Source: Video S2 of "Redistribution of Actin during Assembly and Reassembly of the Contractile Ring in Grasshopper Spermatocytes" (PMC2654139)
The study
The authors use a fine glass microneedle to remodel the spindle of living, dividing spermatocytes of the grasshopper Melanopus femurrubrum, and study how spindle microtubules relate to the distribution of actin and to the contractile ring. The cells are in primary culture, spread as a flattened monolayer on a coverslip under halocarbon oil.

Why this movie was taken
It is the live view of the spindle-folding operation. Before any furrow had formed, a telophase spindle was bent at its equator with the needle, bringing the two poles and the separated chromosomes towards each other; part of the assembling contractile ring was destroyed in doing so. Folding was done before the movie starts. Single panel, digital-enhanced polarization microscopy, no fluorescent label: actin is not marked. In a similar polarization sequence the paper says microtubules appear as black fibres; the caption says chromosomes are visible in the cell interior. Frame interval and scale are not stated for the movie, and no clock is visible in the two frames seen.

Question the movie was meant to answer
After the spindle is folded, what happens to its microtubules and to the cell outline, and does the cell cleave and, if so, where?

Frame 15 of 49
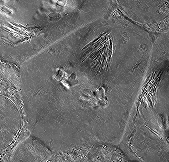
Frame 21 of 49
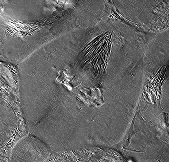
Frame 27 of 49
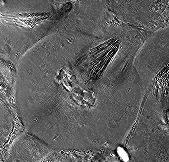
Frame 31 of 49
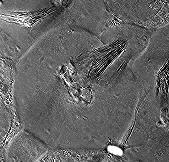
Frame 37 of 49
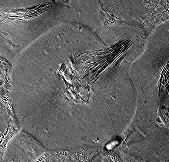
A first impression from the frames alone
Furrow forms around the distal part of a one-sided bundle, as in a monopolar division, and not between the chromosome sets. Seen: both margins turn inward on either side of the bundle's outer end and close onto it. No ingression appears between the two chromosome sets, and both stay in the main body. Established: monopolar cells of other types can cleave near the distal ends of stabilised microtubules. Inference: folding turns a bipolar telophase spindle into a functionally monopolar one, with the old midzone (probably plus-end rich) facing one cortex. The bundle, not the space between the poles, would then set the furrow site. A surviving ring remnant near the bend is an alternative, because actin is unmarked.

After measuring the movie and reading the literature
Furrow forms around the folded spindle's outer end
In the one folded-spindle cell filmed, the cell pinched around the single regrown fibre bundle and not between its two chromosome groups, starting near the bundle's outer end and finishing near its middle, as the source paper itself reports.

This movie cannot test what causes the furrow: the bundle was not moved or removed, and neither actin nor midzone is marked. What follows is where the furrow forms, in one folded cell.

A telophase grasshopper spermatocyte, folded with a needle, begins with two chromosome groups side by side and one fan of fibres facing the upper-right cortex. An undisturbed cell would cleave between the groups. This one does not. The fan narrows into a bundle and the margins on both sides turn inward around it.

The observation holds. The right margin near the tip bulges until about frame 13, then reverses; the upper-left margin follows from about frame 20. The gap across the bundle falls from 41 px at frame 27 to 13 px at frame 48 (hand-read). The lower right side moves out or holds steady while the notches form, though it also moves in after frame 39, so later rounding contributes to shape. The chromosome groups draw together and nothing cuts between them.

The first reader stopped early. The furrow is distal only at first, at 0.77 of the bundle's length at frame 27; it is at 0.40 by frame 48. The shift survives a 5 px reading error. Its distance from the chromosome end changes little, 31 to 25 px, while the distal part grows from 9 to 37 px.

That growth favours the authors' account: a spindle that starts monopolar builds a new pole and midzone, and the ring forms round that midzone. Their fixed cells show this, and their distal growth in seven live cells, 2.3 to 12.1 um, resembles my approximate 2.5 to 9.8 um. 'Monopolar' therefore describes the start only. Ring remnants do lie at the bend, but the new plane is perpendicular to the old one and old actin lies along microtubules before the new ring appears. I could not time the faint flanking fibres: the test failed its control. Fibres also extend toward the lower-left margin with no furrow there.

Video S1, a collapsed spindle, shows furrows across both of its two lateral bundles. No second folded cell is supplied.

The source paper states that the nascent furrow encircles the bundle near its distal end, calls the folded spindle monopolar, reports 15 cells, and prints this cell with arrows at the furrow sites. Furrowing from one-sided arrays is also known from drug-induced monopolar cytokinesis. The event is real and already reported; I claim nothing new.

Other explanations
(1) Remains functionally monopolar; plus ends alone set the furrow (first reader). FOR: paper calls the newly folded spindle monopolar and says initiation coincides with microtubule arrival; faint fibres end at the right notch. AGAINST: bundle runs 37 px beyond the furrow by frame 48; new pole and midzone in Fig 2C; fibres also reach toward the lower-left margin from about frame 17 and no furrow forms there. Not testable: fibre timing by patch darkness failed its control. About 6% as the whole account; it may describe the start.
(2) The surviving original ring contracts. FOR: Fig 2A d and 2C e, i put ring remnants at the bend, close to the new furrow. AGAINST: the text gives the new plane as perpendicular to the original, and Fig 2C f, j show old actin lying along microtubules before the ring forms. This cell has no actin mark. About 6%; remnants as an actin source are the authors' own account.
(3) Neighbours or general rounding push the margin in. FOR: the right neighbour fills the notch, and the lower right side also moves in after frame 39. AGAINST: two opposed notches close on the bundle while that side is still moving out or steady, and a separate pocket is left. About 3%.

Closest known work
PMC2654139 (source, opened): nearest. Same cell, same furrow, same word 'monopolar'; it adds that the spindle becomes bipolar and the furrow ends at the new equator. Left as new: nothing beyond per-frame positions for one cell.
PMC6398982 (opened, passages): cites drug-triggered monopolar cytokinesis (Hu et al. 2008, not opened), with regulators at microtubule tips and a furrow placed without a conventional midzone. Differs: drug, no folding.
PMC3672163 (opened, passages): HeLa monopolar cytokinesis, furrowing cap beyond the end of polarised monopolar spindles. Differs: human cells, drug, said to lack a midzone.
Earlier grasshopper papers cited by the source (refs 27, 29) were not found in open form and not read.

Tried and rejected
Dating flank fibres by patch darkness: failed, an empty control patch also darkened. Automatic trace of the lower-left margin: wandered, discarded. Two-cluster chromosome separation: rough, trend only. The control line is used only up to about frame 38; after that it moves inward. Furrow positions in Video S1 were judged by eye, not measured. Searches for earlier grasshopper and silkworm papers gave no open copy.

